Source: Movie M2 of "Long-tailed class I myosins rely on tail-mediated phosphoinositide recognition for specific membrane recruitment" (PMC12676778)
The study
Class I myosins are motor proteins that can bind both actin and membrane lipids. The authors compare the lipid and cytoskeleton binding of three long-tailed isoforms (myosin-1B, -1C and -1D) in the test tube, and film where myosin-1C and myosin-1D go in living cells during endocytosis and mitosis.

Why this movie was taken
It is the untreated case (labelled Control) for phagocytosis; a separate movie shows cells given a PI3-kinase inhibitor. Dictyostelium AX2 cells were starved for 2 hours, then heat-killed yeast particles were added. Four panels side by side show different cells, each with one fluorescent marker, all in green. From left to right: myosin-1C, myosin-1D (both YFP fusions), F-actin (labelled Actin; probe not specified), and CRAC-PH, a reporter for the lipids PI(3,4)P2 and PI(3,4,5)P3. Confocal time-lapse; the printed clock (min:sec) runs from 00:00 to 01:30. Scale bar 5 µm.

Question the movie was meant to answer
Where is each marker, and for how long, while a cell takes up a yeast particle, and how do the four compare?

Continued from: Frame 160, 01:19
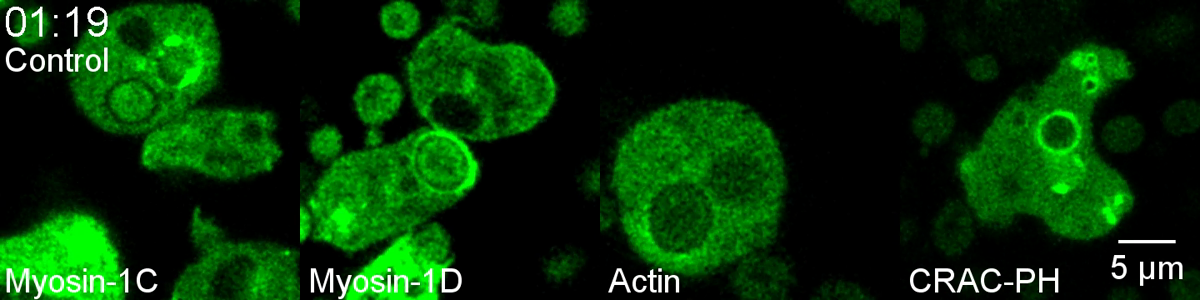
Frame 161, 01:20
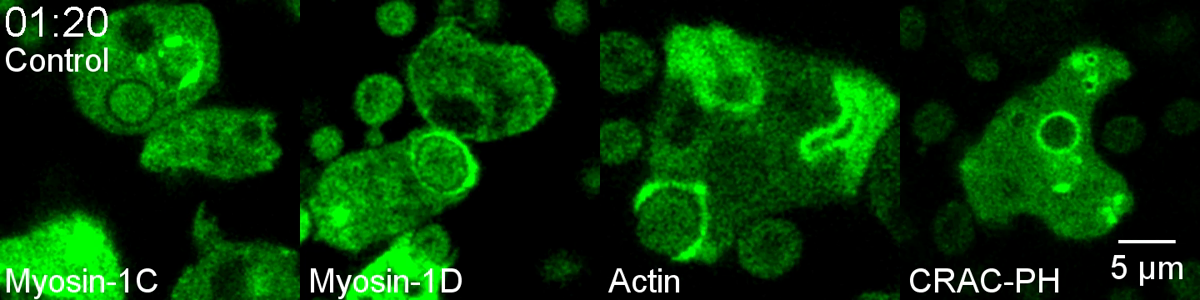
The actin cell has not regrown its cortex in one second. Its roughly 40-second record has restarted for the second time, returning the smooth, uncoated cell to an open cup with F-actin at both edges. The repeats add no independent uptake events.

The starting state helps explain the other actin structures. The fold's walls run into a broad F-actin-rich cell margin and pinch its narrow lumen into two pockets, so it may be an inpocketing of the surface; on earlier passes it became a closed loop within a few seconds, so the connection cannot be settled in one plane. The ring at the opposite corner sits in similarly dense actin. On earlier passes its lumen was darker than the cytoplasm within half a second of this state, so it fits a deep cup or an enclosed compartment.

Myosin-1C remains in a bright outer patch and a few inner spots about 51 seconds after the gap in its coat closed, consistent with patchwise loss from a vacuole that is also shifting in the plane. CRAC-PH keeps its complete ring, while myosin-1D still replays its late cup.

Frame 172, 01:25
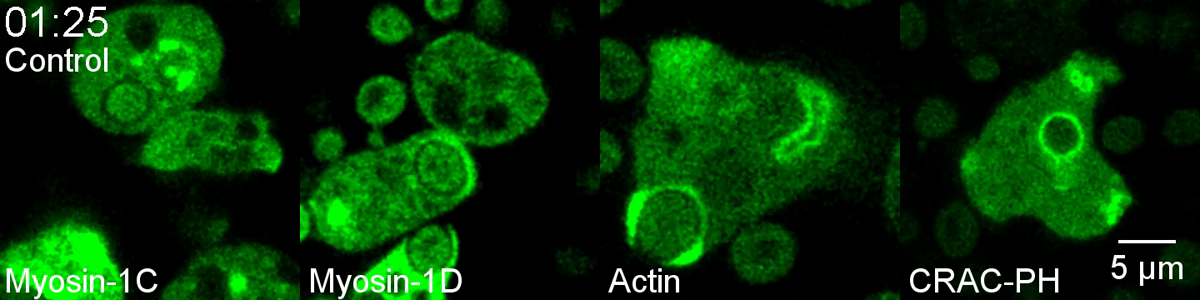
Myosin-1C is now seen only as clumps where its phagosome lay. By about 56 seconds after the gap in its coat closed, the bright outer arc has broken into a few thick patches around a small, uneven outline. This is compatible with patchwise loss, but the yeast's own section has almost gone from view, so the plane probably grazes the vacuole and the patches may belong to a coat that continues above or below. The older phagosome stays bare. In a cell below, a tapered projection lengthens until about 01:22, then broadens and dims by 01:25, probably leaving the plane; the bright myosin-1C body beside that cell's dark vacuole, seen on and off since the start, is strong again.

CRAC-PH keeps its complete phagosome ring. The bright spot beneath it gives way to a fainter looped compartment close to the vacuole, while the small rings in the upper protrusion crowd together and thicken, so these smaller lipid-marked structures change within seconds.

In the actin replay, clearing cortical actin again leaves the fold a closed loop in this plane. Myosin-1D again lingers on its outer margin.

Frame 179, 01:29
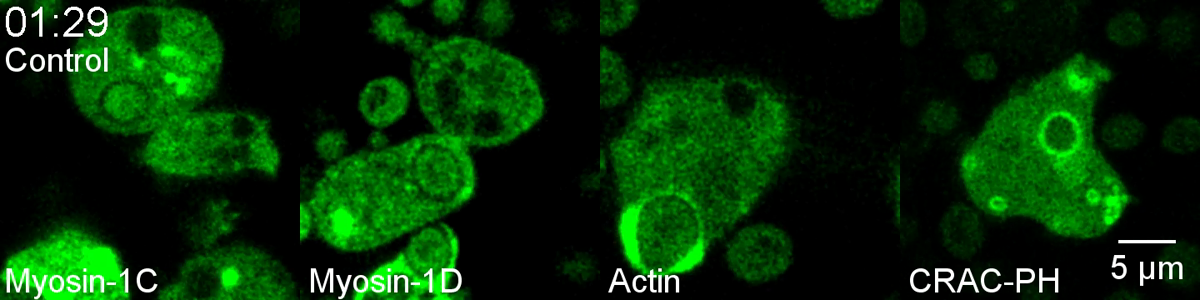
The CRAC-PH cell resolves new internal compartments while its phagosome keeps a complete lipid ring. At the lower protrusion, a compact patch opens into two or more tiny rings by 01:28, and another ring becomes clear near the far margin by 01:29. These are probably small macropinosomes or endosomes still carrying PI3-kinase lipids, though shifting focus could reveal them. The loop beside the phagosome fades toward the cytoplasm.

In the myosin-1C cell, about 60 seconds after the gap in the coat closed, only a few shrinking clumps remain and no continuous border is visible. The yeast itself can no longer be made out there, so the vacuole has probably left the plane and the end of its coat cannot be timed. What can be compared in these single phagosomes is that myosin-1C was still strong more than 40 seconds after apparent closure, myosin-1D had largely gone within about 20, F-actin's cap clears in 15-18, and CRAC-PH is still present.

The actin replay shows the fold's walls merging by 01:26 and fading over two to three seconds as a nearby uncoated vacuole enlarges or enters focus. Myosin-1D replays its loss from the outer margin.

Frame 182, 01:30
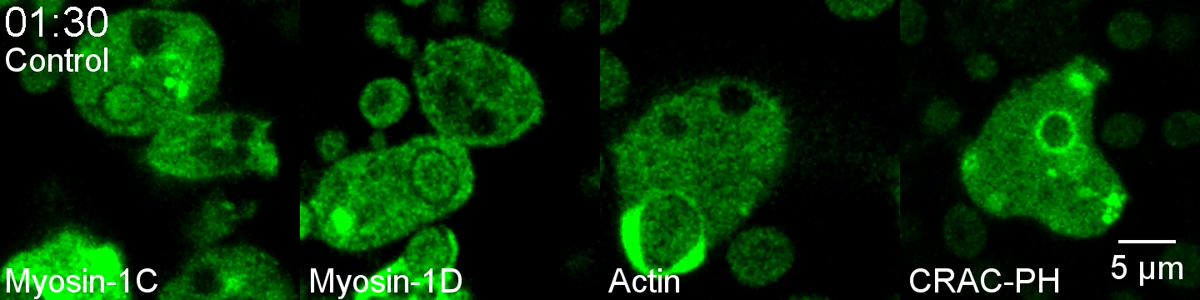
The uptake membranes hardly change in this last second. CRAC-PH still forms a complete ring around its yeast. Myosin-1C remains only in a few clumps about 61 seconds after the gap in its coat closed, and since the yeast is no longer visible in that part of the section, its full clearance is not recorded. The CRAC-PH cell's small ring near the far margin becomes a dim patch within about a second. The tiny compartment has more likely moved out of the plane than lost its lipids that fast.

The actin replay again shows an uncoated vacuole beside the vanished fold while F-actin stays in the cup's edge wedges, and myosin-1D replays its fading from the outer margin.

The myosin-1C cell's two vacuoles still differ. The older yeast lost its myosin-1C by 00:08 and has stayed bare, but its sealing time was never seen, so prolonged retention is shown for one phagosome, not as a general property of myosin-1C.

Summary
Dictyostelium engulfs yeast by wrapping it in a cup of plasma membrane, driven by actin polymerization, then seals the rim and remodels the new phagosome. F-actin lined an open cup at 00:00, gathered at its two edges, formed an outer cap by 00:21 and was almost gone by 00:39. Myosin-1D outlined a cup by 00:05, stayed longest on its outer margin after the flap joined at about 00:11, and faded from about 00:23 to 00:30. Myosin-1C lined a cup whose lips met near 00:21, parted again in this plane from 00:23 to 00:28 and joined at about 00:29. It nearly encircled the phagosome from 00:44, was fullest near 01:07 and broke into pieces from 01:13-01:15; from about 01:19 the vacuole was also leaving the plane. CRAC-PH spread from a local arc to most of the yeast's outline by 00:30 and remained a complete ring at 01:30.

Myosin-1D (about 31 s) and actin (about 40 s) are repeated records, restarting at 00:31 and 01:02, and at 00:40 and 01:20. Their later appearances are replays, not new uptake.

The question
The movie answers this partly. All four markers line the membrane around yeast during uptake (myosin-1C, actin and CRAC-PH at 00:00, myosin-1D by 00:05). Myosin-1D neared the cytoplasmic level by 00:30, about 19 s after its cup looked closed, and F-actin by about 00:39. Myosin-1C was still strong at 01:12, 43 s after its last apparent closure at 00:29 or 51 s after the lips first met. Its clumps at 01:30 cannot time its end, because the yeast was no longer in the section. CRAC-PH persisted throughout, so its lifetime is only a minimum. However, an older yeast in the myosin-1C cell was bare by 00:08, with its sealing unseen. Each marker is in a different cell, most cups had begun before filming, and one plane cannot prove sealing. Recruitment order and typical lifetimes therefore remain open.

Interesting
1. Myosin-1C spread around its phagosome after apparent closure (00:44-01:07), then broke into pieces (01:13-01:19). It may rebind internalized membrane and leave by patches. The first breaks came while the yeast was still fully in section, so I am moderately sure of them; the later clumps and the rebinding are uncertain because the vacuole turned or left the plane. Fast 3D imaging with a membrane marker, plus photobleaching of the coat, would test this.

2. The F-actin-lined fold lost its lumen before most of its coat (00:08, replayed at 00:46), while actin grew at the cup. It may be an abandoned macropinocytic cup flattening out. My confidence is low, because replays are not replicates, the fold could leave the plane, and released Dictyostelium macropinosomes also lose their F-actin coat soon after sealing [PMC7614961]. A fluid dye with 3D actin imaging would show whether it sealed.

3. CRAC-PH marked a pocket without visible yeast, which apparently closed at 01:05-01:07, so PI3-kinase lipids probably serve macropinocytosis alongside phagocytosis in one cell. I am moderately sure. Fluid dextran uptake would confirm internalization, and PI3-kinase inhibition would test the need for these lipids.

